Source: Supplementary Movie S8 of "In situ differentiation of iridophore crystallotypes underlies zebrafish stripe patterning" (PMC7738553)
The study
The authors ask how the dark (blue) stripes and light (yellow) interstripes of adult zebrafish form, and whether the light-reflecting cells (iridophores) of the two regions differ in origin, structure, gene expression and physiology.

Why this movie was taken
Some pigment cells respond to neuroendocrine factors such as norepinephrine (NE), so the authors exposed the adult pattern to NE and filmed it. Single panel, colour images at low magnification; no fluorescent label is mentioned, so the colours are those of the skin itself. Dark stripes contain melanophores (black pigment granules) and iridophores, which reflect light from stacked guanine crystals; light interstripes contain xanthophores (yellow to orange pigment) and iridophores. The printed clock runs from 0 to 22 min over 23 frames. Genotype, NE dose for this movie (10 µM was used on isolated skin elsewhere in the paper), exact time of NE addition and scale are not stated; there is no scale bar.

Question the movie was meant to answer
Does the appearance of stripes and interstripes change during NE treatment, and if so how, where and when?

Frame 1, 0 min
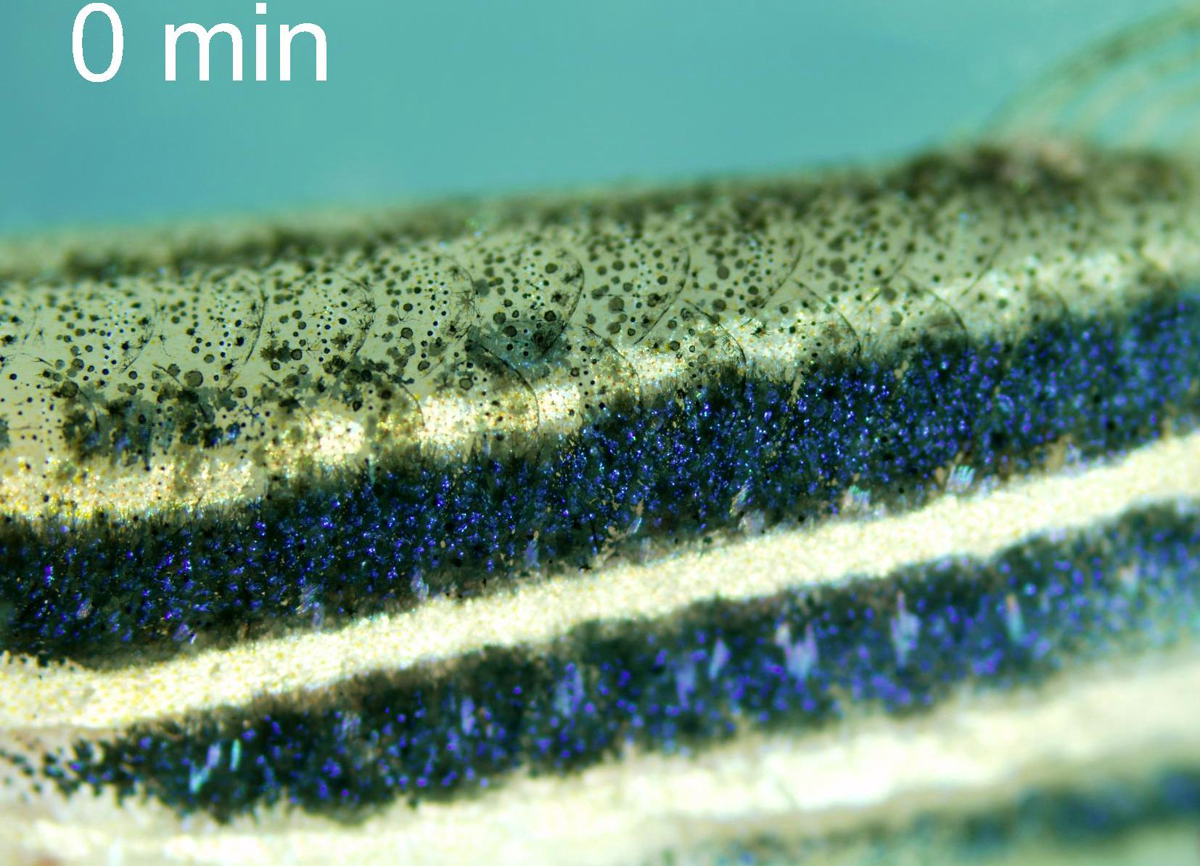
The adult zebrafish flank is a layered optical tissue. In dark stripes, melanophores provide an absorbing background for iridophores whose guanine crystals reflect selected wavelengths. In light interstripes, iridophores form a bright reflective sheet beneath xanthophores. The arrangement of cells is stable over minutes, but their contents can move. In fish generally, NE acting on adrenergic receptors, often by lowering cAMP, sends melanosomes inward along microtubules, and in some species it alters the crystal spacing or tilt of iridophores, shifting their colour. The experiment asks whether stripe and interstripe iridophores share such responsiveness.

At 0 min the stripe melanosomes look largely dispersed: melanin forms a nearly continuous dark field with fringed edges, against which iridophores glint as separate blue-violet points. This short-wavelength reflection suggests closely spaced crystal stacks. Interstripe iridophores instead reflect broadly and almost without gaps, with fine yellow-orange xanthophore pigment specks over them. Dorsally, where melanophores lie more sparsely over the scales, the cells are mixed: some hold melanin in compact round spots, others spread it into broad, irregular patches. Because the time of NE addition is unknown, this is a starting state, not necessarily an untreated one; those compact cells could reflect early aggregation or normal variation.

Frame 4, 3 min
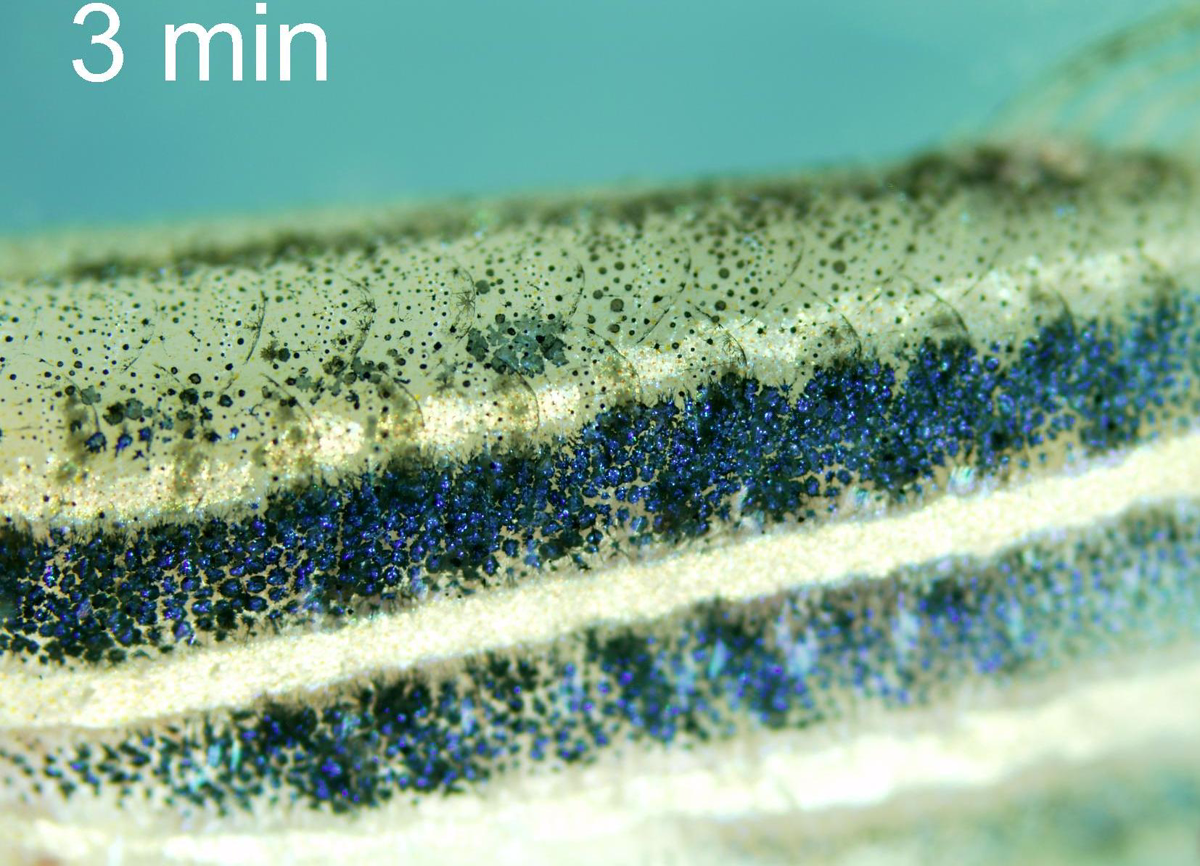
Stripe melanophores are pulling their melanosomes inward. By 1 min pale gaps open along the edge of the upper stripe next to the central interstripe, and in the lower stripe. By 3 min much of the lower stripe and the anterior upper stripe has begun to break into islands, roughly one per cell, while the crowded middle of the upper stripe is still about nine-tenths covered. Dorsal scale melanophores also shrink to smaller dots, so many were only partly aggregated at 0 min. Pigment retreating this fast, with the islands staying in place, fits transport within cells rather than migration. NE is known to aggregate zebrafish melanosomes, with lower cAMP favouring dynein-driven transport (PMC11161791). The lag may reflect uneven NE access or differing sensitivity.

Xanthophores respond too: in the anterior central interstripe their yellow spots shrink and fade to about half their contrast, probably as pigment draws into the cell centres. The iridophore sheet beneath stays bright.

Stripe iridophores begin shifting to longer wavelengths. Some elongated reflectors in the lower stripe, probably iridophores, turn from violet to cyan, gaining green relative to red. Uncovered beige skin would add red as well, so lost melanin backing alone does not explain this.

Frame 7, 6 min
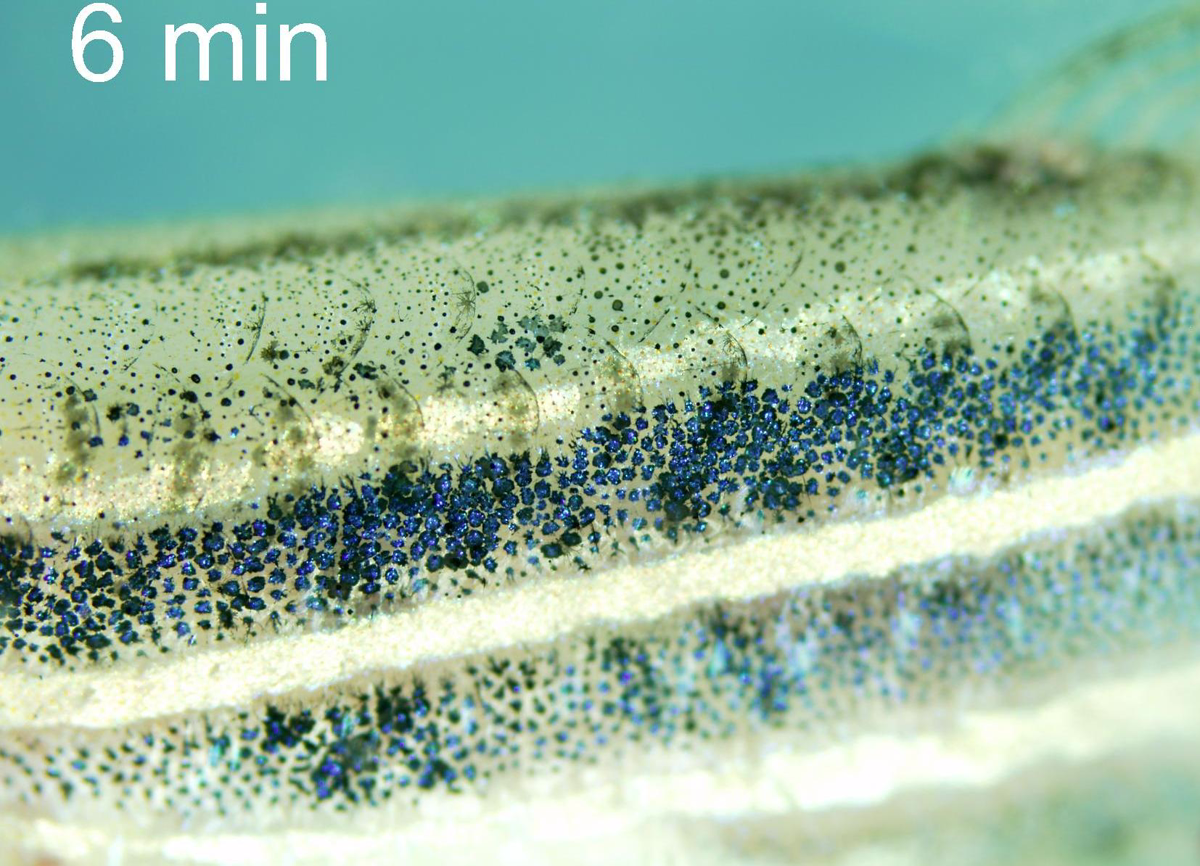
The lagging stripe melanophores are now aggregating too, so the delay seen at 3 min was one of timing, not an inability to respond. The dense middle of the upper stripe loosens from 4 min, yet melanin still covers about seven-tenths of it at 6 min, and many cells there still touch. The lower stripe is well ahead: posteriorly many cells shrink to small dots, while some anterior clusters remain broad. The merged dorsal scale patch also separates into individual cells. Thin melanin spikes along the upper stripe's dorsal edge are attached to single islands, probably melanosomes still travelling inward along microtubules in cell processes.

Xanthophore spots in the anterior central interstripe are now few and faint, and those of the dorsal light band have shrunk to small orange points. In zebrafish scales, epinephrine gathers carotenoid droplets toward the nucleus (PMC5342826), so the same is likely here.

As melanin withdraws, the gaps turn pale beige, while blue iridophore glints stay mainly over the islands, suggesting that melanin backing helps make the blue visible. Glints whose surroundings are still dark have nonetheless gained green relative to red and blue, which favours a real iridophore shift over background loss alone. The interstripe iridophore sheet remains bright.

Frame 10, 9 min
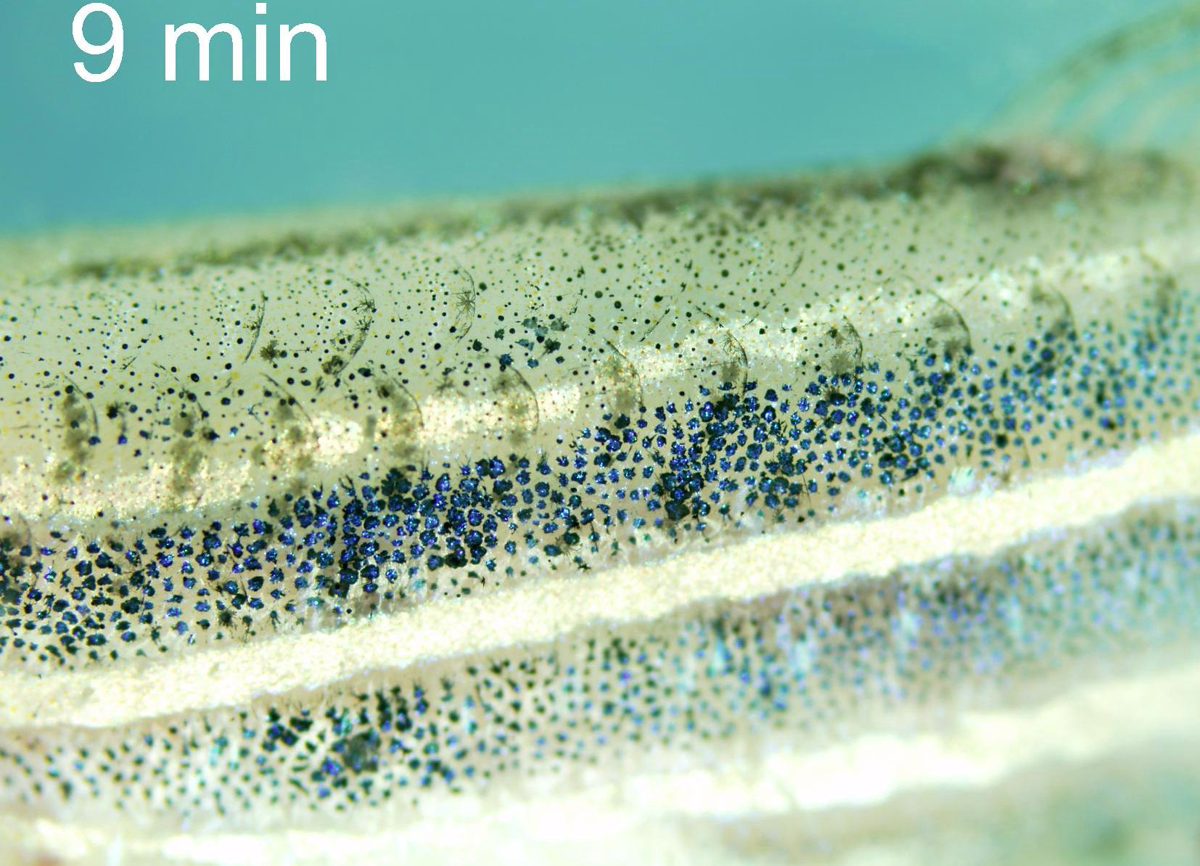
Stripe melanophores continue drawing their melanosomes inward, and the upper stripe is now in mid-response: melanin cover in its crowded middle falls from about seven-tenths to under half, as fast as in the previous three minutes. Pale gaps now surround most of its cells. The lower stripe, by contrast, is nearly finished outside its anterior clusters, and fewer scale melanophores in the dorsal patch remain broad. Most upper-stripe islands are still angular and shorter spikes remain along the dorsal edge, whereas many dorsal scale cells are already round dots. Aggregation in the upper stripe is therefore incomplete, perhaps because some melanosomes remain in cell processes or NE arrives more slowly there.

Over the shrinking islands, stripe iridophores still glint, and several violet points have become bluer or dimmer, notably in the anterior lower-stripe cluster. Among glints still surrounded by dark melanin, colour changes little in this interval, so much of the further paling probably comes from lost melanin backing. Near the upper stripe's ventral edge, whitish reflective streaks stand out where melanin has withdrawn. In the central interstripe, xanthophore spots stay faint, and the iridophore sheet still shows no clear response.

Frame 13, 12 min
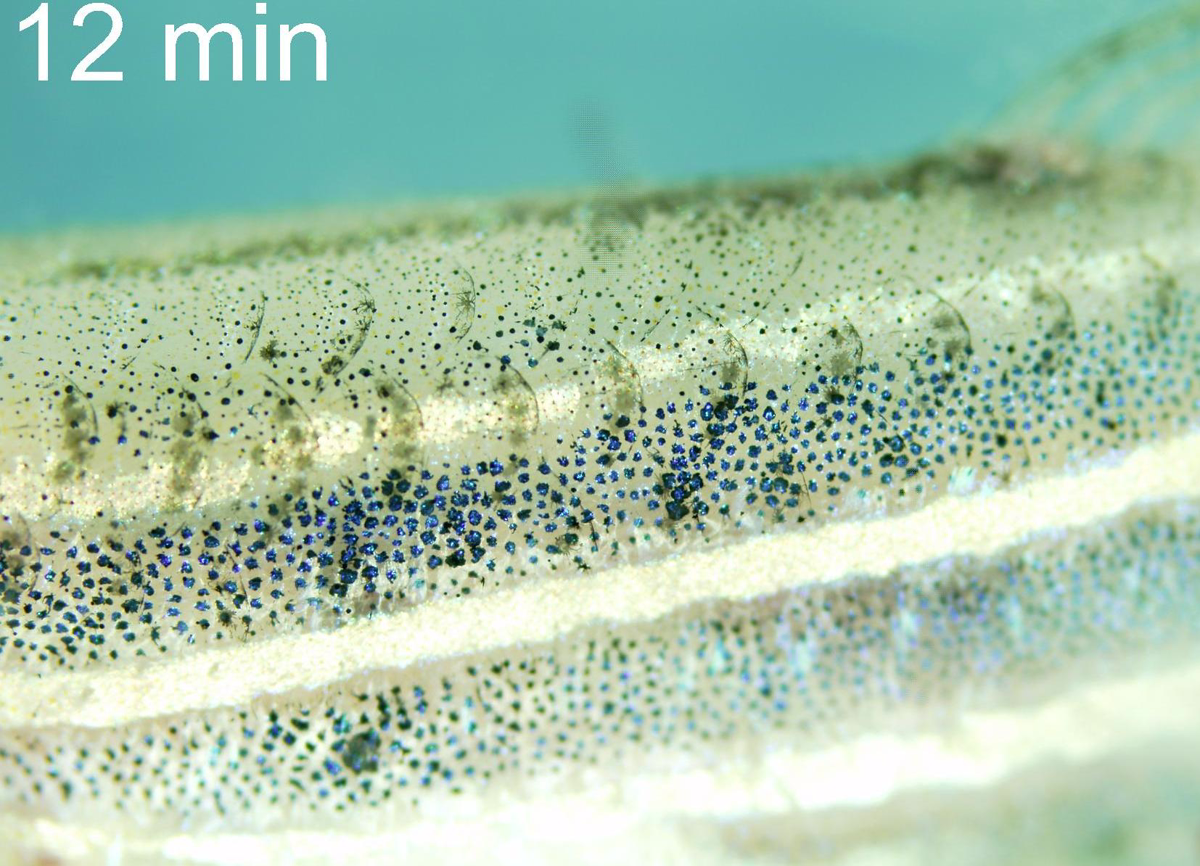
Stripe melanophores are still concentrating their melanosomes. From 9 to 12 min the upper stripe loses another third or more of its melanin cover, its islands shrinking by about a quarter while staying in place; this is slower than before 9 min but not yet a plateau. In the crowded clusters, pale gaps widen around individual cells, and many islands become rounder as melanin leaves their corners and the dorsal-edge spikes largely disappear into them. The dorsal scale patch also condenses further. One large patch in the anterior lower stripe stays broad while its neighbours contract, so the 6 min conclusion that lagging cells differ only in timing does not cover every cell; this patch may be less sensitive, or pigment lying at another depth.

Stripe iridophores still glint over the compact melanin, with fewer violet points and more blue ones, shading to cyan posteriorly. This could include further crystal movement, but shrinking melanin backing now contributes too. Reflective streaks near the upper stripe's ventral edge remain exposed. The interstripe iridophore sheet keeps its brightness and hue, while xanthophore spots over it remain faint and those of the dorsal light band have lost most of their yellow surround.

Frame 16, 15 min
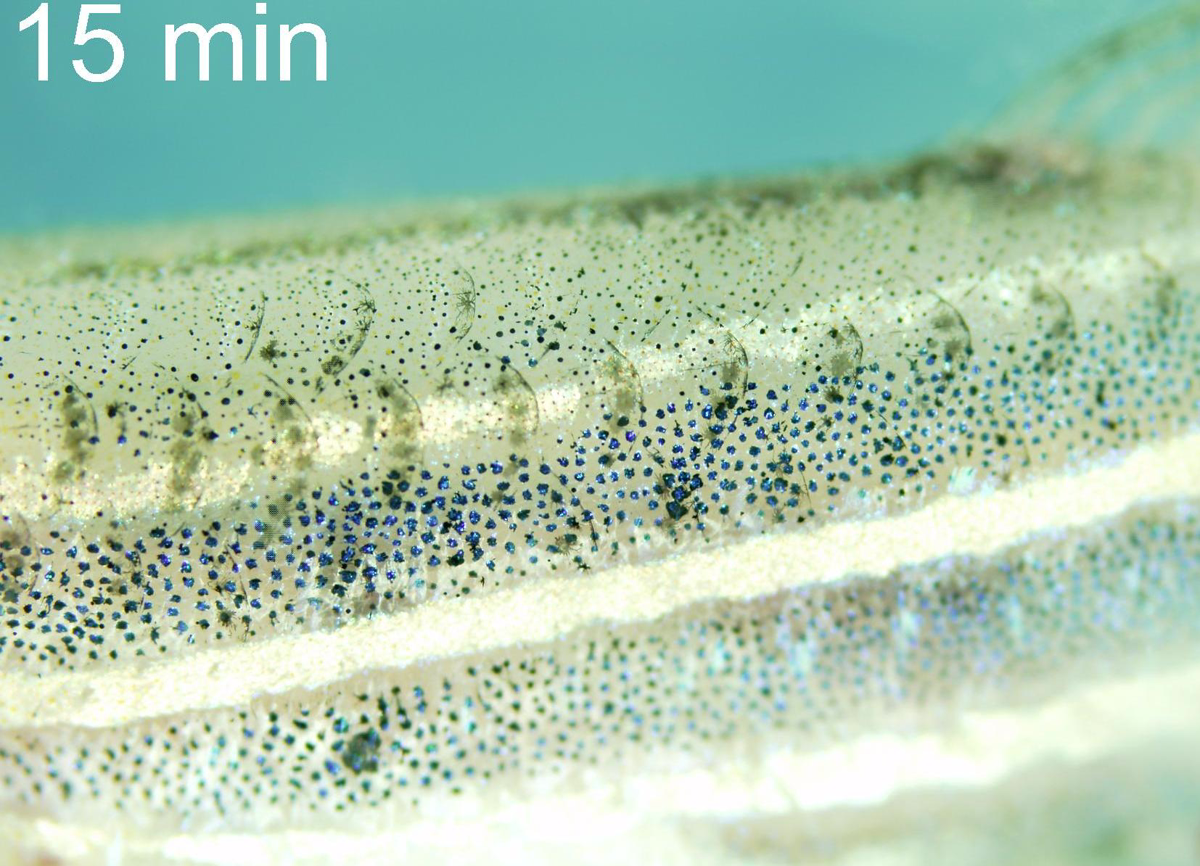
Stripe melanophores are approaching a steady aggregated state, but inward movement continues in the crowded parts of the upper stripe. There, melanin cover falls from about three-tenths to two-tenths as touching islands separate into compact, rounder units without changing position, while most dorsal scale dots and lower-stripe islands barely change. In cells that have stopped shrinking, melanosomes probably now lie close to the centre, where crowding limits further packing, and continued adrenergic signalling would hold them there. The broad patch in the anterior lower stripe still does not contract, strengthening the case that it is not simply late.

Stripe iridophores continue a gentle drift from violet toward blue in the upper-stripe clusters, although scattered violet points persist. Because the islands are still shrinking beneath them, this late drift says little about crystal spacing by itself. The interstripe iridophore sheet remains bright and pale, and some small xanthophore spots over its anterior part begin to stand out again, perhaps as pigment packed more compactly.

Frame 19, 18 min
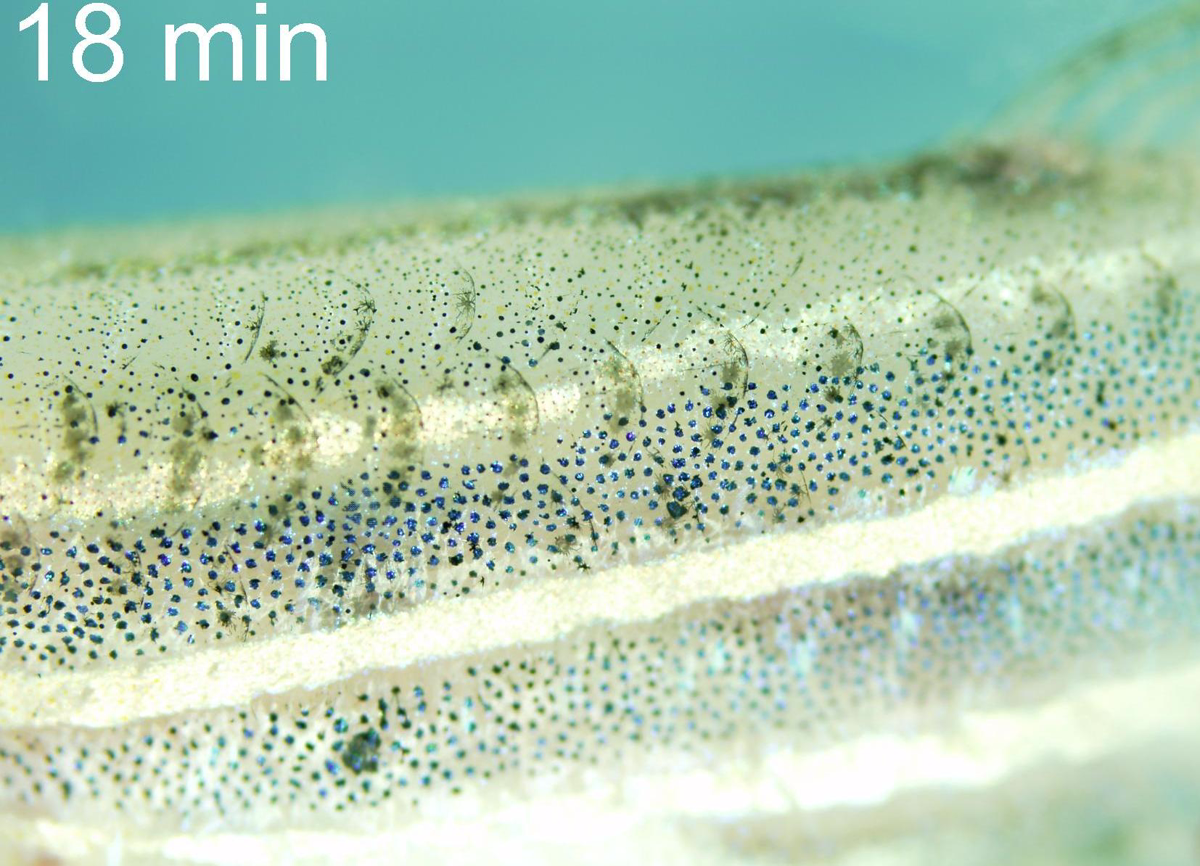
Stripe melanophores have almost finished concentrating their melanin; the remaining movement is mostly in the upper stripe's last crowded clusters. The mid-stripe clumps loosen gradually into separate, compact islands, and even their largest dark patch shrinks slightly, so it is late rather than fixed. Most lower-stripe islands and dorsal scale dots hold their size. A few thin-armed, star-shaped cells become easier to see as neighbouring melanin withdraws. These are probably melanophores with pigment still in their processes, so, like the broad lower-stripe patch, they suggest that not every cell responds fully.

Stripe iridophores still glint on the compact islands, with fewer violet points and a little more blue to blue-green, although isolated violet points persist. Further crystal movement could explain this small drift, but so could the islands' continued shrinkage. The interstripe iridophore sheet looks unchanged, but it is nearly saturated in its brightest parts, so a subtle shift there could be missed.

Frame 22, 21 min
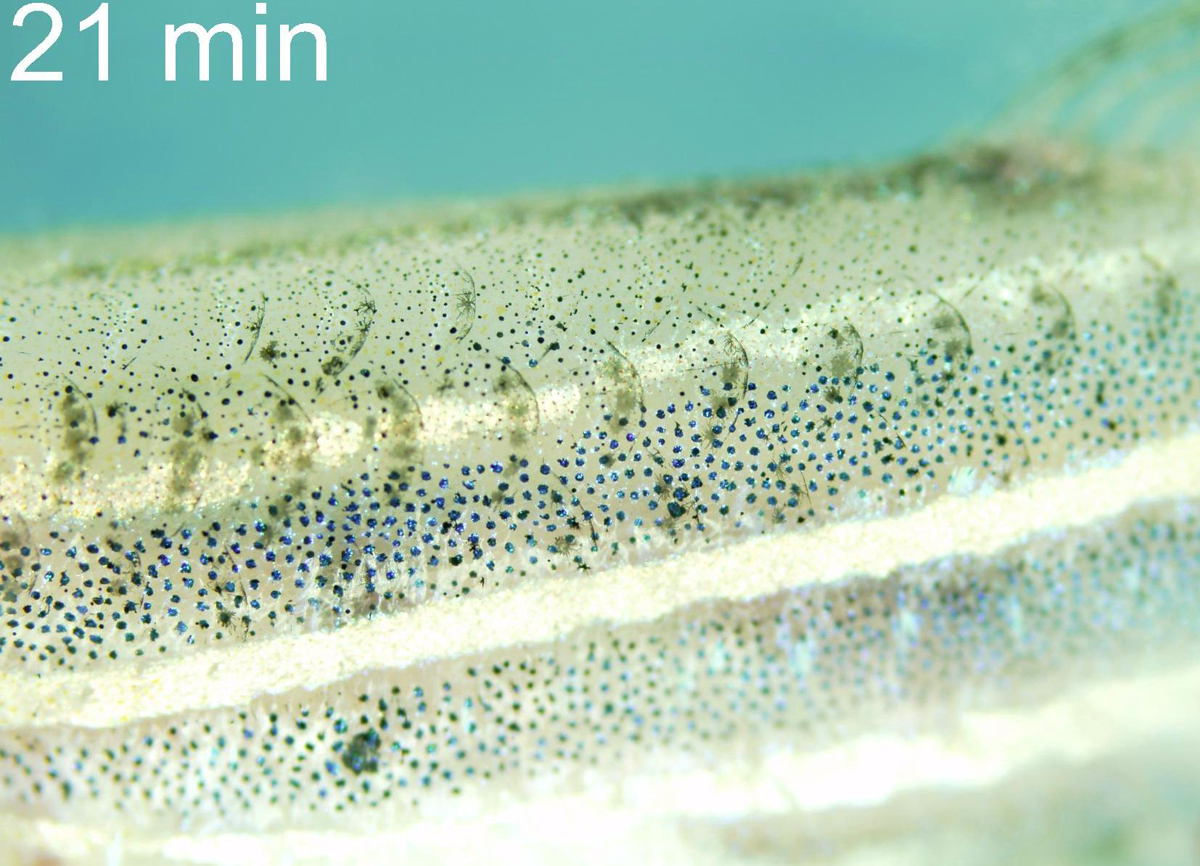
Stripe melanophores have come close to an aggregated plateau. Over these three minutes the islands keep their places and lose only about a tenth of their area in the upper stripe, mostly by rounding in its crowded clusters, and the dorsal scale dots hold steady. Continued adrenergic signalling probably keeps inward transport dominant, so melanosomes stay packed at the cell centres instead of spreading again. The largest dark patch of the mid-stripe is still contracting slowly. The broad lower-stripe patch and the thin-armed, star-shaped cells do not change, so time alone is not bringing those to the compact state.

Stripe iridophores now show little further colour change: blue to blue-green glints remain over the islands, and isolated violet points persist. This late settling accompanies the melanin plateau and does not separate the two causes, whereas the violet-to-cyan shift of some reflectors in the first four minutes was hard to explain by lost backing. The posterior blue-green bias may partly reflect viewing angle on the curved flank. The interstripe iridophore sheet shows no visible change, within the limits of its near-saturated brightness.

